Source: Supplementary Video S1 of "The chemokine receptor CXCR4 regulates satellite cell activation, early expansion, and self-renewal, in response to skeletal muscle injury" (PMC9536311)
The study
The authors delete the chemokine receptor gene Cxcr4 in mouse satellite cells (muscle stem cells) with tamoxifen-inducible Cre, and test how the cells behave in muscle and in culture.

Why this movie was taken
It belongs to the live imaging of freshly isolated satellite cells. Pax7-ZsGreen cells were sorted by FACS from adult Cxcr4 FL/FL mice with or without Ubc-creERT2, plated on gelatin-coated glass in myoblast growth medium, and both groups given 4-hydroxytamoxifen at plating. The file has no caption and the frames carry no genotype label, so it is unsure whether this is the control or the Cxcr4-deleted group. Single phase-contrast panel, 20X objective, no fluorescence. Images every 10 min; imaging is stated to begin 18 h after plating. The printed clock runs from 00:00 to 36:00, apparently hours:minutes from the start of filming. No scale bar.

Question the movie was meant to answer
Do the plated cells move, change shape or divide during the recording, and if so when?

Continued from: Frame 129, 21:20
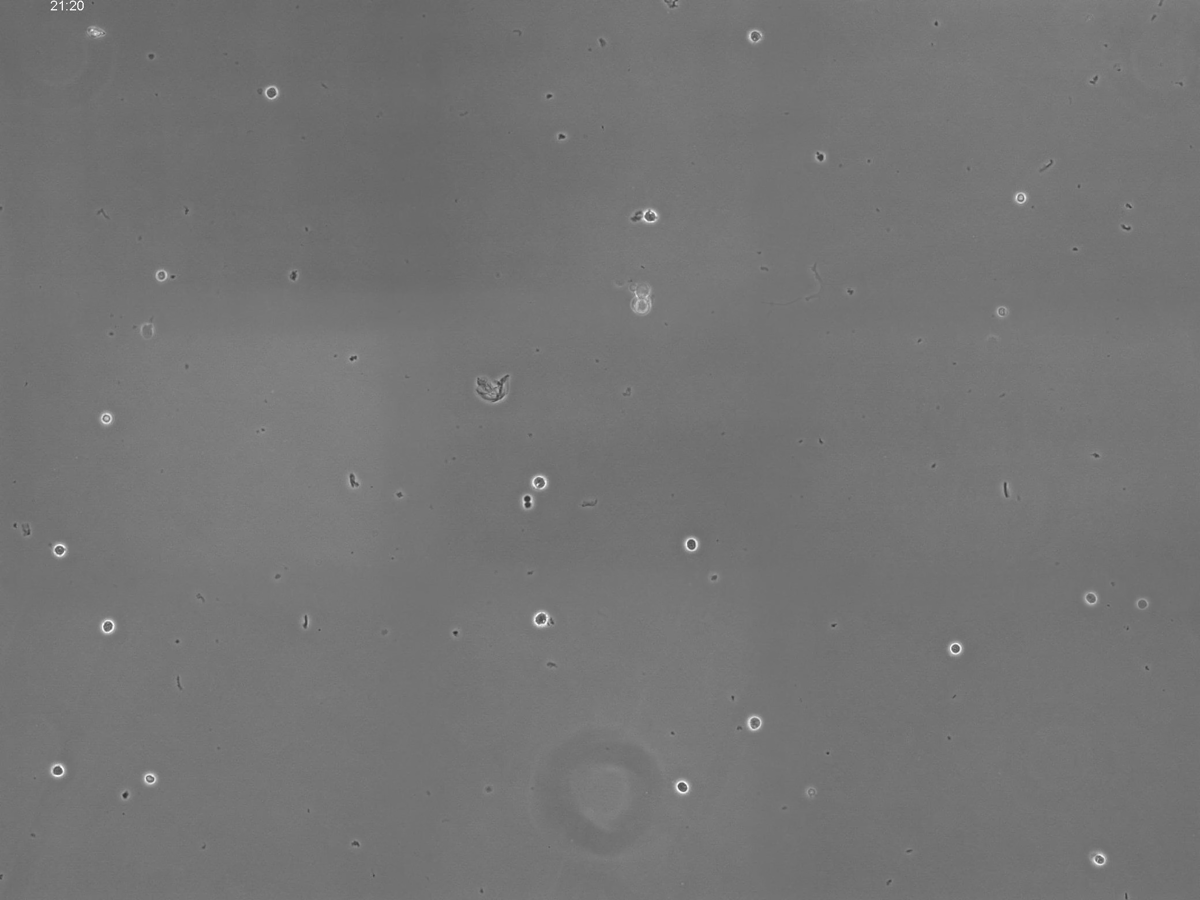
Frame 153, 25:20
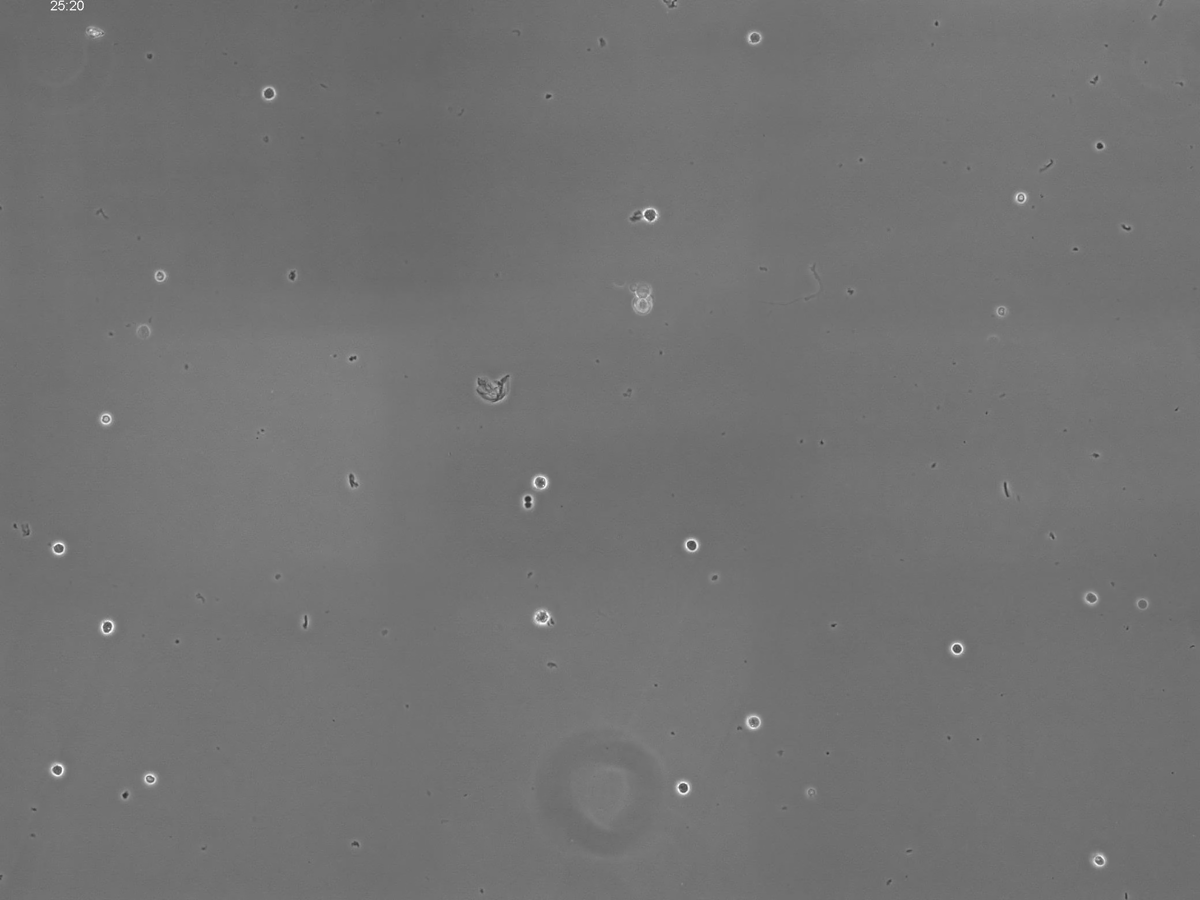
The satellite cells continue to grow without spreading or dividing at 25:20, about 43 h after plating. The central and lower-central cells are now about 16% wider than at the start and the bottom-centre cell about 12%, while most residents have gained 4 to 9% and the small bright-centred cells none. Such uneven growth fits asynchronous activation, with adhesion or cytoskeletal remodelling lagging behind; progressive swelling of failing cells remains possible.

The lower-central cell also becomes lumpy from about 23:10 and stays so, partly because specks adhere to it. Cortical blebbing could produce the rest in either early activation or death. The cell beside the upper-central fragment alternates between angular and round outlines, so its shape changes are reversible rather than lasting remodelling.

The dark cell in the upper field makes its longest and most persistent run yet, nearly twenty diameters in nearly one direction. It loses its side body by about 22:20 and stays small and compact, without flattening or a leading edge. A loose speck starting behind it goes the same way at least as fast until about 23:20. A shared current carrying a detached, probably dying cell therefore fits better than crawling.

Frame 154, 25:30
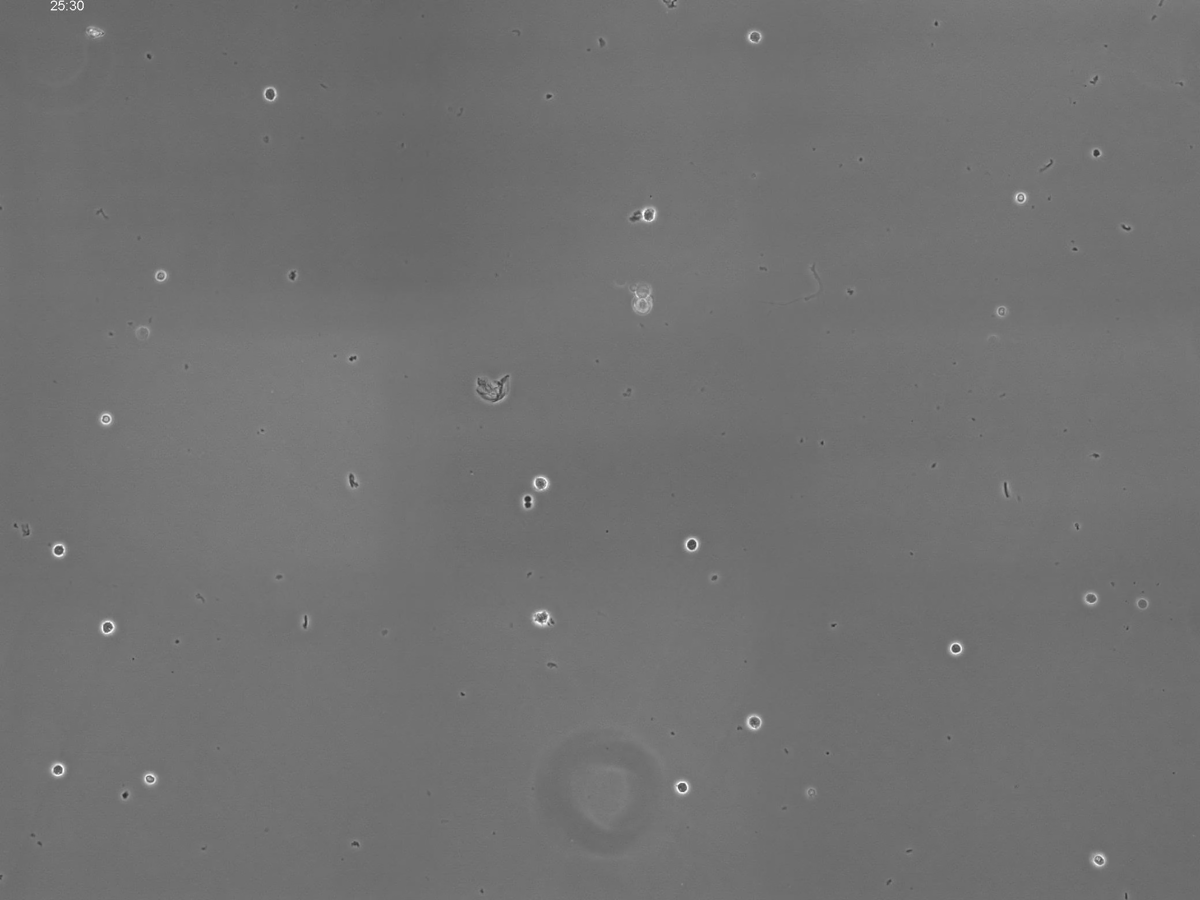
The satellite cells remain rounded and undivided at 25:30, about 43.5 h after plating. The residents keep their bright halos and shift by no more than a small fraction of a diameter, so these ten minutes add little to the choice between slow activation, weak adhesion and poor viability.

The dark cell in the upper field advances only about half a diameter, still compact and without a leading edge or fragmentation. An elongated loose fragment in the right half of the field seems to move about two diameters in a different direction, so local currents are probably still carrying poorly held material, including this cell.

The lower-central resident keeps its granular, uneven outline without advancing or flattening. The cell beside the upper-central fragment and one near the upper left look slightly less circular. Weak cortical contraction could do this as activation begins, but a small tilt or focus change would look the same, so persistence is needed.

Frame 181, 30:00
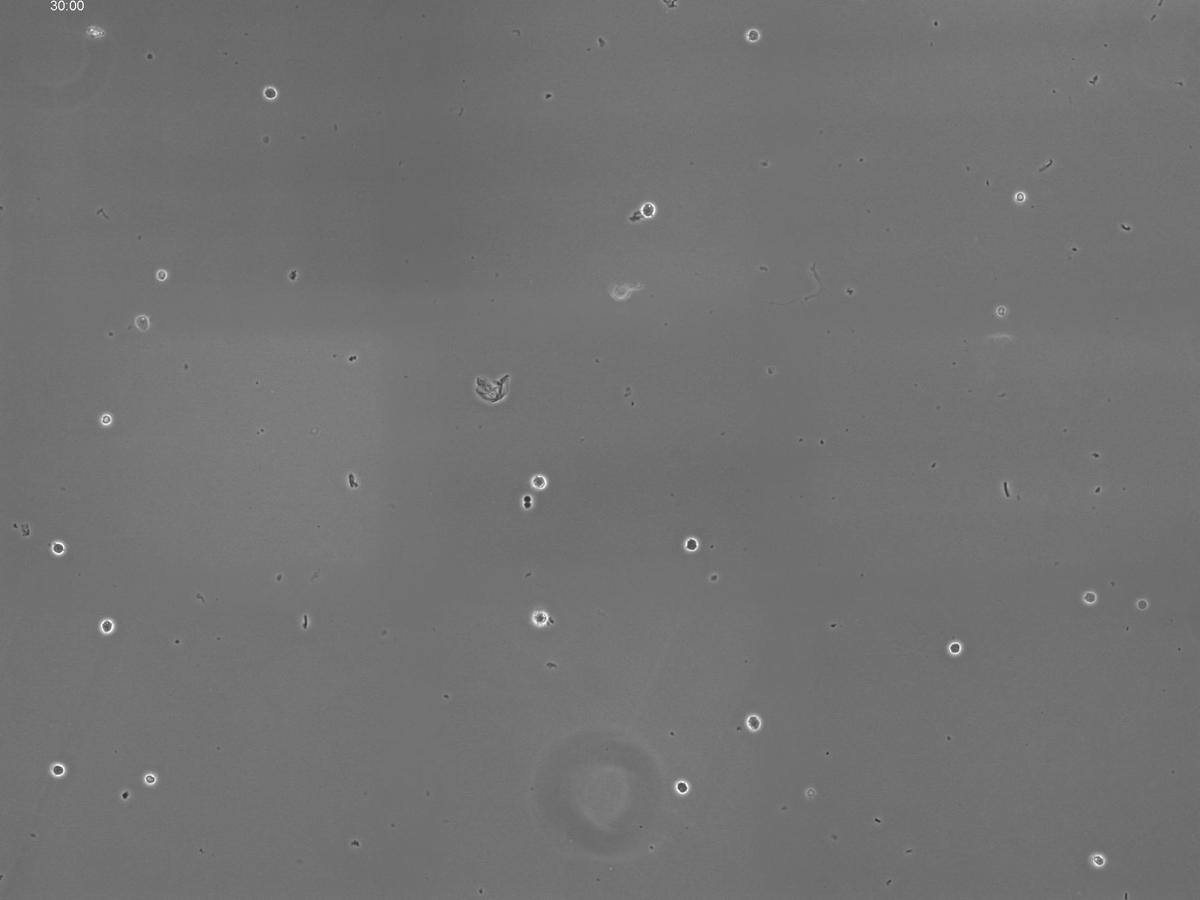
Four satellite cells have separated from the rest by growth at 30:00, about 48 h after plating. The central, lower-central and bottom-centre cells are now 18 to 19% wider than at the start and the cell beside the upper-central fragment about 13%, against 5 to 8% in most residents and none in the small bright-centred ones. All remain in place, unspread and undivided. Growth makes general loss of viability less likely, so incomplete activation or poor spreading on this surface gains weight.

The lower-central cell keeps changing shape without travelling: its lumpy outline flattens and refills, then looks nearly round by 29:20. Reversible cortical blebbing would fit better than progressive apoptotic fragmentation, though rocking or the adjoining specks could contribute.

The central paired body stays upright until 28:00, topples onto its side within the next ten minutes, and fades and crumples by 30:00. It is probably a tethered, degenerating ghost, not a dividing cell. A pale ring on the left shifts about half a diameter and sharpens; settling or tilting is likelier than spreading.

The dark mobile cell zigzags about six diameters to the right edge and leaves by 28:30, still compact.

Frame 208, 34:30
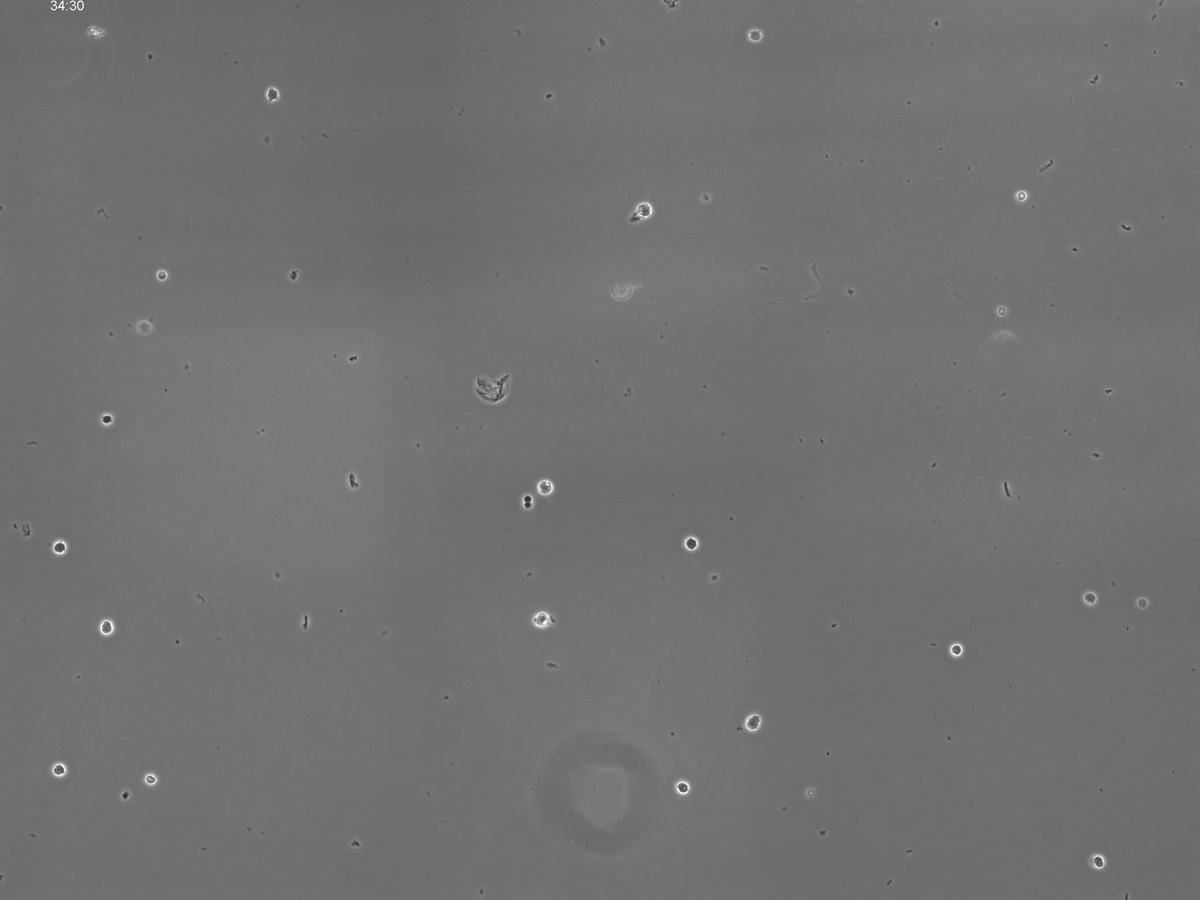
The enlarged satellite cells now also have restless outlines at 34:30, about 52.5 h after plating, though none spreads or divides. The lower-central cell reaches about 27% above its starting width, the bottom-centre and central cells more than 20%, and the fragment-side cell about 18%; if they are near-spherical, the largest have roughly doubled in volume. The lower-central cell becomes wedge-shaped by 32:20 and refills. The bottom-centre cell turns oval and lobed from about 30:20, and its lobes shift between successive frames. The upper-left cell repeatedly puts out short points that are gone within about 20 minutes. Such reversible changes fit contraction or blebbing of a live cortex better than apoptotic fragmentation, although swelling and attached specks complicate the reading.

The central cell wavers and slips about half a diameter around the doublet, and the fragment-side cell edges onto its fragment. Neither has a lasting leading edge.

One small cell near the left edge loses its bright centre from about 32:00, is densely dark by 33:00 and stays so, without having grown; it is probably condensing and dying. The pale ring above it fades and sharpens in turn but is still distinct. A dark body, probably the lost mobile cell, re-enters at the right edge at 30:40.

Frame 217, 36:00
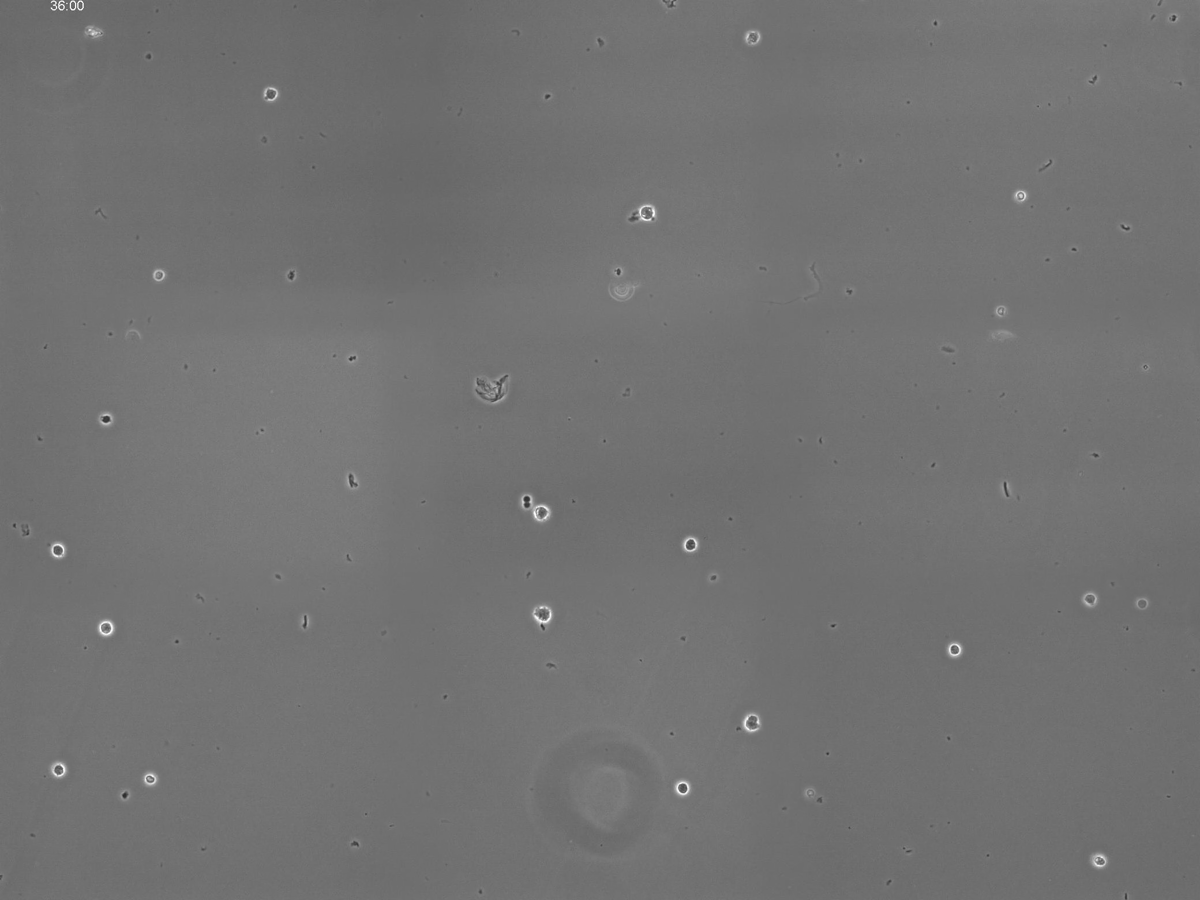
The central satellite cell makes the clearest move yet by a resident. Between 34:30 and 35:00 it swings from above the dark doublet, touches it while briefly tapered, and rounds up again below it, about one and a half diameters away. At 35:40 it shifts sideways and opens a small gap, while the doublet stays fixed. Bleb-driven crawling along a neighbour would fit an enlarged, active cell. However, a small dark body above it drifts farther in much the same direction at first, so local currents moving a weakly gripped cell remain possible.

The lower-central cell shifts by about half a diameter at 34:50, roughly the opposite way, as its speck swings from side to underside; the cell may be rolling or reshaping its cortex. The residents that stayed small barely move. The bottom-centre cell looks two-lobed from about 35:10 to 35:50, then knobbly, but one outline encloses it throughout, so no division is completed. The pale ring at the left fades to an arc, probably a ghost.

At 36:00, about 54 h after plating, a few cells have enlarged by about a fifth to a quarter in width without spreading. Partial activation, poor adhesion and swelling all remain possible, and with the genotype unknown, none can be tied to Cxcr4 loss.

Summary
Quiescent satellite cells, once isolated, must activate before they crawl and divide: they grow, adhere and rebuild their actin cytoskeleton. In other work, leaving quiescence for the first S phase takes about 36 h and includes substantial cell growth [PMC8836154]. Here the residents stay round, thick and almost fixed from 00:00 to 36:00, about 18 to 54 h after plating, but some of them grow.

Growth becomes measurable between 08:00 and 12:00. Four cells, the central, lower-central, bottom-centre and fragment-side ones, end about 19 to 27% wider than at the start, most others gain 7 to 10%, and small bright-centred cells do not enlarge. The four become granular or change outline, most clearly from about 23:10.

Two loose pale cells travel much farther. One stops near the left edge by about 04:40. The other turns dark between 15:10 and 15:30, lifts out of focus from about 18:20 to 19:30 and leaves by 28:30, so it was probably a dying cell carried by the medium. A resident near the left edge darkens similarly from 32:00.

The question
The movie answers partly. Division: none is completed between 00:00 and 36:00; the paired body near the centre topples after 28:00 and decays as a probable ghost. Spreading: none, since the residents keep bright halos throughout. Size and shape: yes, in a minority, with growth from about 12:00 and reversible protrusions or lobes later, such as the central cell's short process near 19:00 and the bottom-centre cell's lobes from 30:20. Movement: loose cells move from the first hour; a resident first shifts at 16:40 and moves most between 34:30 and 36:00, but drifting debris prevents calling this active migration. In the paper's other movie, also unlabelled, some cells are already oval at 00:00, several are spindle-shaped by 08:10, and more cells are present by the end. Remaining round is therefore not the only behaviour in this kind of recording, but nothing here can be assigned to Cxcr4 loss because the genotype is unknown.

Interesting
1. Growth is strongly uneven: if the cells stay near-spherical, the largest roughly double in volume while the small bright-centred ones do not grow. This could be asynchronous activation in which growth is uncoupled from spreading, or swelling in failing cells. Confidence is high for the size change, low to moderate for its cause. Combine cell-volume measurement with EdU, MyoD and phospho-S6 staining and a viability dye.

2. The enlarged cells also repeatedly lose and regain their round outlines. Reversible actomyosin blebbing would suggest living cells, although attached specks could mimic it or rock them. Confidence is moderate for the shape change, low for the mechanism. Image LifeAct at seconds-scale intervals, with and without blebbistatin or a ROCK inhibitor.

3. The central cell, one of the four that grew most, swings around a fixed doublet in its final move. It might be crawling along a neighbour by blebs, or be swept around an obstacle. Confidence is low. Track it against inert beads, and test whether laminin coating, added CXCL12 or a CXCR4 blocker changes movement in cells of known genotype.

